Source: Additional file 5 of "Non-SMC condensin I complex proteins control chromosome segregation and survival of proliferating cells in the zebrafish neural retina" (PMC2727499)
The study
The authors examine what condensin I, a protein complex that acts on chromosomes, does in a developing vertebrate. They use zebrafish carrying the cap-g s105 mutation, a premature stop codon in the gene for the condensin I subunit CAP-G, and antisense knockdowns, and look at dividing cells and at the retina.

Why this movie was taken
It shows cell divisions in a live cap-g s105 mutant embryo at 32 hours post fertilization, for comparison with a wild-type movie of the same kind. The view is the proliferative ventricular zone of the neural tube, at hindbrain level according to the text. All nuclei carry the transgene H2A::GFP, a histone fusion that labels chromatin, shown in grey. Single panel, confocal, 40x; the embryo is in agarose with tricaine to reduce movement. The caption gives a 15 min interval; the methods give one frame per 30 or 60 s, without saying which applies here, and 36 frames do not match exactly. No clock or scale bar is given.

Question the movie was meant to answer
How do chromosomes behave, and how does mitosis proceed over time, in progenitor cells of the mutant?

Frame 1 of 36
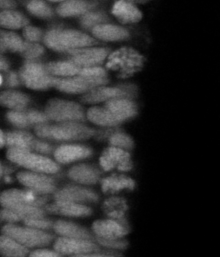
The hindbrain wall here is a pseudostratified neuroepithelium, in which each progenitor spans the tissue and its nucleus migrates with the cell cycle, coming to the ventricular (apical) surface to divide. H2A::GFP marks the chromatin, so the elongated, evenly labelled nuclei stacked perpendicular to the ventricle are mostly in interphase, while mitotic cells round up along the edge of the dark lumen.

From other work, condensin II acts inside the nucleus from prophase, whereas condensin I reaches chromosomes mainly after nuclear envelope breakdown, shaping and stiffening them so that sister chromatids, untangled by topoisomerase II, separate cleanly. Loss of CAP-G should cripple condensin I, though maternal product may have supported earlier divisions. The test is whether these chromosomes compact, align and part normally.

Several progenitors are already in mitosis at the ventricle. One large, round cell has coarse, thread-like chromatin, so some condensation proceeds in the mutant; it is probably in late prophase or prometaphase. Farther along the surface, one cell holds lumpy, indented chromatin and its neighbour a ragged band, possibly a forming metaphase plate. A dimmer, speckled cell beside them may be another mitosis partly out of focus. No chromosome separation is evident yet, and a single frame cannot distinguish delay from normal progression. Small bright spots deeper in the tissue could be condensed chromatin from dying cells.

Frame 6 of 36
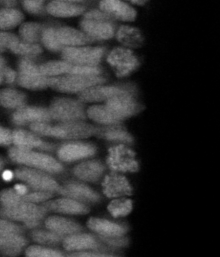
The mitotic progenitors are still arranging their chromosomes, and none has visibly separated them. In the lower ventricular group, the ragged band is as long as, and only slightly thicker than, the metaphase plates in the companion wild-type movie, so an edge-on plate remains the best reading for the first few frames. It then thickens by about half into a granular mass. The plate may be turning its face toward the viewer, since spindles rotate in neuroepithelia, or its chromosomes may be spreading from poor alignment. Condensin I loss could cause the latter by weakening centromeric chromatin against spindle pull, but one optical plane cannot decide. A faint strand briefly crosses the gap to the indented cell, possibly a protruding arm or simple overlap.

The indented chromatin opens into a ring with a dark centre, then a broad, granular mass, as a prometaphase array or plate seen face-on would. The third cell brightens, first ring-like, then notched; the large round cell stays coarse, and another speckled cell appears above it. At a probable 30 s per frame this is about 2.5 min, too short to call an arrest.

Deeper in the tissue, an intensely bright chromatin body appears and rounds into a sphere, probably pyknotic debris from a dying cell. Its origin in failed mitosis was not seen.

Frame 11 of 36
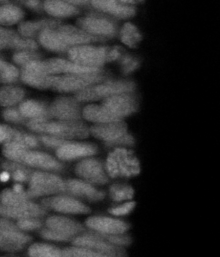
One lower progenitor probably already carries a separated sister set, although I did not see the separation. The lowest cell's notched chromatin narrows within about two frames into a bright, even oblique bar that persists. The bar is only about two thirds as long as the plate-like band seen at the start and has less than half its area, close to one sister set after anaphase in the companion wild-type movie and much smaller than a wild-type metaphase plate. An anaphase or telophase set turning edge-on fits this better than a plate. The cell beside it shrinks to a small, uneven mass with a dark gap between them; the two could be sisters, or products of different divisions.

The large cell's granular chromatin gives way to thick strands with dark gaps, as in late prophase or prometaphase. The mass also broadens by about a third and dims, although chromosomes gathering on a spindle should pack closer, so a wider section, or a different nucleus entering focus, is likely. Either way, substantial condensation occurs in the mutant, probably supported by condensin II and perhaps residual maternal CAP-G.

The upper coarse cell shrinks to dim remnants, probably because it leaves the focal plane; division along the viewing axis is not excluded. Deeper chromatin spheres brighten and fade, consistent with apoptotic fragments moving through the plane.

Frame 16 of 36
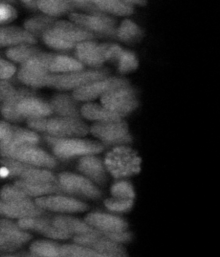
The lowest two progenitor nuclei are relaxing after mitosis. The bright bar dims, thickens and smooths, while its uneven neighbour becomes a small, even dome of similar size, as chromatin does when it decondenses in re-forming daughter nuclei. The two may be sisters, but I did not see them separate. From about frame 13 they touch on the ventricular side, after several frames in which a dark gap ran between them. A chromatin bridge, the defect expected if condensin I loss leaves sisters tangled, should usually be present from anaphase onward, so overlap of two tilting nuclei is the simpler reading; a bridge hidden outside the plane until now is not excluded.

The large cell above them has not advanced to a plate. Its thick strands now look like shorter, more evenly scattered clumps in a rounder mass, consistent with prophase or early prometaphase, or with a different optical slice. No delay can be inferred from so few frames.

Near the upper ventricle, the small coarse nucleus smooths. Beside it, where the large coarse cell had faded, a small, bright, smooth nucleus comes into view, possibly a daughter re-forming, though a neighbour entering focus would look the same. The deep, probably pyknotic sphere persists, and another bright body brightens deep in the tissue, higher up the wall.

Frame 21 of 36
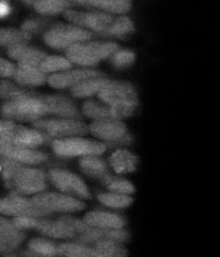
The large ventricular progenitor now appears to pass from prophase into prometaphase. Its fine chromatin clumps fill a broad, rounded mass through frame 19, then within about a frame draw into a smaller, knobbly cluster with brighter clumps. Nuclear envelope breakdown, followed by spindle microtubules gathering the chromosomes, would explain this abrupt change; a shift in optical plane could contribute, and H2A::GFP does not show the envelope. This favours late prophase for my earlier readings, so the cell is progressing rather than arrested. It is also the step at which condensin I would normally gain access, so alignment and separation are the real test.

Below it, the two probable daughter nuclei flatten into smooth parallel ovals with a thin dark gap between them, as expected of re-forming interphase nuclei. Their earlier contact is gone, which weakens the bridge interpretation, at least in this plane.

Farther up the ventricle, another large nucleus becomes more coarsely textured, perhaps entering prophase.

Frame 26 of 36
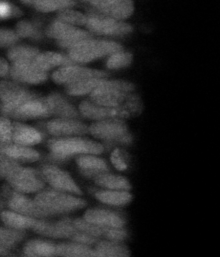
The lower ventricular progenitor probably passes through separation largely outside the optical plane. Its knobbly cluster becomes a dim disc with two brighter rim clumps by frames 22-24, fades further, then appears in frame 26 as a brighter, uneven oblique crescent on the side away from the lumen. The crescent is about the size of one sister set re-forming in the companion wild-type movie, and smaller than a wild-type metaphase plate, so it is more likely early telophase chromatin than a plate assembling. A spindle pointing through the plane would explain the fading and return, and one wild-type cell fades and returns in much the same way. The change is fast, however: only about six frames from the compact cluster, roughly 3 min at a probable 30 s per frame, so a neighbouring cell entering focus is possible. I see no second chromosome set, so anaphase is not shown.

The coarse nucleus farther up the ventricle breaks into bright clumps near its apical edge, then into dimmer, scattered spots around dark gaps. This fits prophase or prometaphase entering the plane, although overlapping nuclei obscure it. Similar scattered spots appear in a wild-type progenitor entering mitosis, so they do not show misaligned chromosomes.

The two probable daughter nuclei stay smooth and separate, with no visible bridge.

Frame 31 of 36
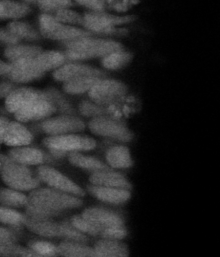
The lower ventricular progenitor's chromatin now behaves as a daughter nucleus re-forming: the uneven crescent fills into a notched dome within a frame or two, then becomes a smooth, rounded nucleus by frame 31. This fits telophase chromatin decondensing as a nuclear envelope rebuilds around it, and the loss of texture makes a refocused plate unlikely. Some of the widening could still be a tilting nucleus. In the companion wild-type movie, a progenitor that divided obliquely to the plane passed from ring to smooth nucleus over a similar number of frames, but there a probable sister came into view beside it. Here I did not see separation or a sister, so a clean anaphase remains unshown and a neighbouring nucleus entering focus is possible. If this is one cell, the mutant can exit mitosis.

Farther up the ventricle, the coarse cell sharpens into distinct clumps, first loosely ring-like, finally in two irregular groups around a dark gap. This supports prometaphase, probably a loose chromosome ring, though early anaphase is not excluded. Well above it, at the edge of the view, another clumped nucleus appears, probably also entering mitosis. A tiny, bright sphere passes deep in the tissue, consistent with apoptotic debris.

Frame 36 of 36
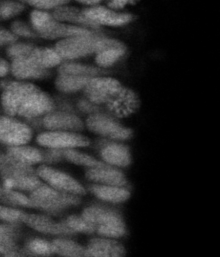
The coarse ventricular progenitor is still in mitosis, its condensed chromosomes spread through a round mass rather than split into two sets. Its two clump groups become dim and scattered, then by frames 35-36 resolve into short threads arranged like spokes around a darker centre. This fits a prometaphase rosette, seen roughly along the spindle axis, though late prophase remains possible. It makes my early-anaphase alternative unlikely: the two groups were probably parts of this array cut by the focal plane. The chromosomes can therefore compact into separate threads without normal CAP-G, probably through condensin II, but no plate has formed in this cell.

The lower daughter-like nuclei remain smooth and separate, consistent with interphase. Deep in the wall, a compact bright body appears in frame 35 and dims in frame 36, probably an apoptotic fragment crossing the plane.

The movie thus supports mitotic entry and probable exit, but I saw no complete anaphase. The companion wild-type movie, with as many frames, shows a plate held for about 18 frames before it splits into two even, parallel sets. That contrast is suggestive only, because a few mutant spindles lying across the plane would give the same absence. Condensin-depleted chicken cells form wider, fuzzier chromosomes and bridges at anaphase (PMC5868952), the stage missing here.

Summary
In this pseudostratified neuroepithelium, progenitor nuclei reach the ventricular surface to divide, and H2A::GFP shows their chromatin compacting and relaxing. The 15 min caption fits about 25-30 s per frame far better than 60 s, and the companion CAP-G movie (50 frames in 25 min) works out at 30 s, so I take 30 s, or about 17.5 min in all. Several neighbouring progenitors are in mitosis at the start. One holds a band the size of a wild-type metaphase plate (frames 1-3) that then thickens or tilts. The lowest cell shows a bar the size of one wild-type sister set by frames 8-12. By frame 16 (7.5 min) the two lowest nuclei are smoothing, and by frame 21 they are parallel ovals, probably reformed daughters.

Above them, chromatin strands are clear by frame 11 (5 min). They draw into a knobbly cluster around frames 20-21, fade to a dim disc or ring at 22-24, and return as a sister-set-sized crescent at 26 that becomes a smooth nucleus by 31 (15 min). This fits passage to mitotic exit, if it is one cell. Farther up, another progenitor coarsens from frame 21 and forms a probable prometaphase rosette by frames 35-36. Condensation without normal CAP-G probably relies on condensin II, perhaps with residual maternal CAP-G.

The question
The movie answers this partly. Mutant chromosomes compact into distinct threads or clumps (frames 1, 11, 36), at least one probable plate is present (frames 1-3), and two sets of chromatin relax into smooth nuclei (frames 8-21 and 26-31). A permanent arrest in every cell is therefore unlikely.

Separation remains unresolved: I saw no complete anaphase. The wild-type movie of equal frame number shows a narrow plate held for about 18 frames (9 min at 30 s), then two even, parallel sister sets. The mutant shows no such sequence, but only a handful of cells are visible, and spindles pointing through the plane could hide it. Contact between the probable daughters arose around frame 13, after a dark gap, and was gone by about 17, so overlap fits better than a chromatin bridge. Mitotic slowing and weaker compaction cannot be judged from these few cells.

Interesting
1. One progenitor's chromatin goes from ring to smooth nucleus with no visible sister (frames 22-31). A wild-type cell makes a similar passage, but a probable sister appears beside it. The mutant sister may lie out of plane, which I favour, or the cell may have left mitosis without segregating, becoming tetraploid. The crescent's small, sister-set-like size argues against that, and the short time (about six frames from cluster to crescent) leaves room for a second cell entering focus. Confidence in failure is low. Fast z-stacks with a membrane marker, then DNA-content measurement, would decide.

2. Two deep nuclei look large in frame 36, but nuclei with similar outlines occur in the wild-type movie, where overlap can also merge neighbours. Polyploidy after failed divisions is thus not supported by size here. Three-dimensional nuclear volumes and centromere counts in mutants and siblings would test it.

3. Intensely bright, compact chromatin bodies recur deep in the mutant wall through most of the movie, and none as bright relative to its neighbours appears in the wild-type field. They are probably apoptotic, with moderate confidence, but I saw none arise from a mitosis, and this is one field from each embryo. In zebrafish lacking SMC2, a core condensin subunit, liver cells die mainly through p53 (PMC8465584). If defective divisions trigger death here, tracked daughters should become caspase-positive, and p53 knockdown might rescue them. Long-term lineage tracking with a live caspase or annexin V reporter would show whether death follows missegregation.

